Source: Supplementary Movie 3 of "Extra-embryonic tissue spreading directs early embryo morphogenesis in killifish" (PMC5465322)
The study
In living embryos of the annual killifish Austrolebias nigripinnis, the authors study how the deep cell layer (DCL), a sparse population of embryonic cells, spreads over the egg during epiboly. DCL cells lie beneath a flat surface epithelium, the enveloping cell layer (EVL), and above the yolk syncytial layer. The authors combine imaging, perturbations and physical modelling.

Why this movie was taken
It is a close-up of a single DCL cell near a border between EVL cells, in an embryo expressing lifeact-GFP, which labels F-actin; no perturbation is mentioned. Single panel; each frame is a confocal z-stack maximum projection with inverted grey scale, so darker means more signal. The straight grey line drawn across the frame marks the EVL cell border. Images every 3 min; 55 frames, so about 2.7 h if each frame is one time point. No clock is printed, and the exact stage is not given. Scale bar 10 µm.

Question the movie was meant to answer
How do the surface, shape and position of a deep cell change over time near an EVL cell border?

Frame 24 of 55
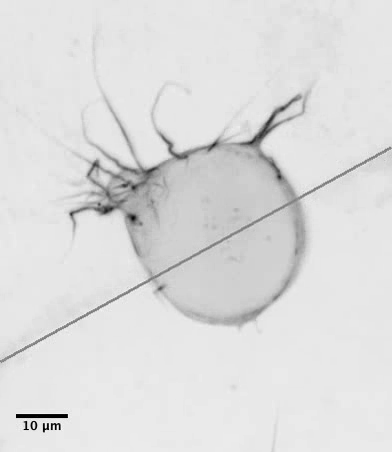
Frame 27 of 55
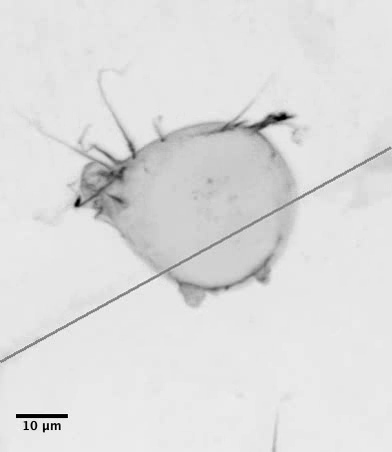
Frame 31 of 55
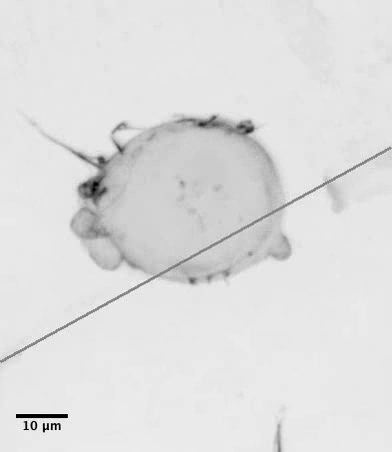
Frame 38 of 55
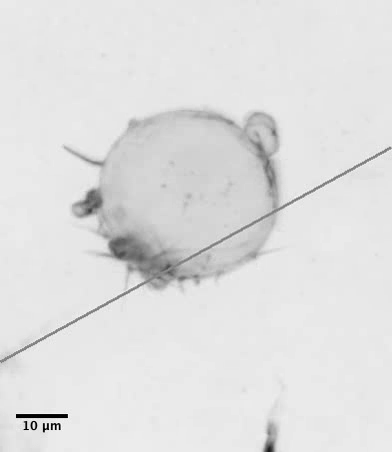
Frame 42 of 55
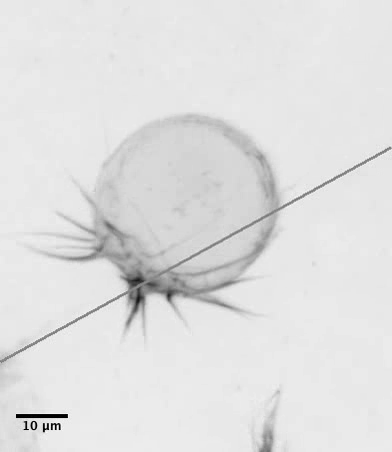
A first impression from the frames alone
Bleb sites step around the cell edge from the old front toward the site of the new one, resembling circus movement. Frames: after the ruffled front pocket condenses, pale bulges appear in sequence along one flank. One is near the old front (frame 28), then one or two further round (30-31), then one almost at the border (33-34). That last site darkens by 36 and is continuous with the F-actin patch that becomes the spiky third front (38-39). The shift is roughly 15 µm of perimeter in about 15 min. Established: bulges that travel around the perimeter (circus movements) are described in fish and amphibian embryonic cells, mainly after isolation. Inference: blebbing here may be a search mode in which a weak-cortex zone travels round the cell until it meets a surface where actin assembly is stabilised, here next to the EVL border. The notes treated these blebs only as ineffective propulsion. Caution: separate blebs also appear on other flanks, at 30-31, 33-36 and 38.

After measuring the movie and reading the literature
Cell bulges before new front, without clear order
In one killifish embryonic cell, bulges appeared at scattered places during one of its two changes of crawling front, and they showed no measurable step-by-step march towards the new front.

Not testable here: fast imaging, other cells and any perturbation. What follows is one cell and one blebbing interval between fronts, so it cannot show what blebbing does.

A deep cell of the killifish embryo crawls in bouts, growing a spiky actin front, losing it and growing another. The reader proposed that, between the second and third fronts, blebs step around the edge from old to new, like a circus movement stopped by the border of the overlying epithelium.

The blebbing is real. From about frame 26 to 38 pale bulges appear, then shrink or darken, and the cell hardly moves in the later part. A bleb near the border darkens at its base, and F-actin there rises in frames 35-37 and joins the patch that carries the third front.

The stepping does not hold. A bleb is already near the border in frame 29, before the supposedly intermediate one in frame 30, and bulges reopen back near 180 degrees in frames 35-36. Of nine steps between ten hand-scored flank onsets, five go forward and four back (rho 0.35, p = 0.16); steps are larger than in shuffled order (43 against 33 degrees); and 5 of 15 onsets lie off this flank. The test recovered synthetic waves in 100 of 100 runs, though no real travelling bleb was available. Raw automated scoring gave p of 0.13, 0.051 and 0.052; removing spike and old-front pieces gave p of 0.20 and 0.41 with only six or seven events. A weak drift, or a wave faster than the frame interval, remains possible.

Nor is a local bleb needed for a front. The second front grew with no bleb seen at its site; the only clear bleb then was on the lower edge. So a bleb preceded the front locally in 1 of 2 cases, and blebs elsewhere darken without making a front.

The best reading is tumble-like scattered blebbing between fronts, in the one interval that shows it. The source legend already says protrusive phases are separated by membrane blebbing; Fig. 6f plots only filopodial directions, and Fig. 7 and Supplementary Fig. 6 show no bleb positions. The nearest paper opened reports randomly oriented blebs during tumbles of zebrafish progenitors. What is left as new is small: bleb order, measured in one killifish cell, showing no significant direction.

The legend's 3 minutes per frame conflicts with Fig. 6f, which suggests about 1 minute; this is unresolved.

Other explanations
1) Circus movement, a travelling weak-cortex zone stopped by the border (about 7%). For: the subset 167, 197/213, 228 deg advances; marginal raw automated trend. Against: the 223-deg bleb in frame 29, return to 178-184 deg, 4 of 9 steps backward, larger-than-shuffled steps, blebs elsewhere. A wave finishing within one frame interval would be missed.
2) A retracting near-border bleb seeds the third front (about 15%; compatible with the main reading). For: F-actin at 210-230 deg rises in frames 35-37, before 240-260 deg in frame 38; 1 event. Against: blebs that also darken elsewhere (38, 118, 178 deg) and make no front; the second front formed without a bleb at its site; the 223-deg bleb in frame 29 made no front for about eight frames.
3) Blebs incidental, front placed by the border or another cue (about 50%; compatible with the main reading). For: second front without a local bleb; source reports repolarisation towards the border. Against a border-only cue: Movie 6 fronts form far from borders.
4) Rotation or drift (under 3%): marks shift by about 5 and 12 deg in opposite senses.

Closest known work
PMC5010735 (opened by keyword), nearest: zebrafish mesendoderm progenitors alternate runs with actin-rich protrusions and tumbles with more, randomly oriented blebs, then change direction. Same: scattered blebs between directed phases. Differs: species, cell type, no epithelial border. Left as new: only the measured lack of order in one killifish cell.
PMC8260996 (opened by keyword): germ cells repolarise after tumbling by actin polymerisation at the future front. Same: actin build-up at the new front. Differs: bleb-driven germ cells.
PMC7588466, PMC2994655, PMC3914813 (abstracts only): E-cadherin focusing blebs; membrane-cortex attachment; perimeter-travelling lamellipodia.
Circus movements in embryonic cells are recalled from older literature; searches found no open paper, so untested.

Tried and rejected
The first kymograph was contaminated by the drawn line; it was interpolated out. One script returned nothing and was rewritten. Automated onsets included spike and old-front pieces, so they are given raw and cleaned. My earlier statement that cortical marks hold their angle was too strong; a check shows small shifts. The idea that each new front follows a local bleb failed for the second front.

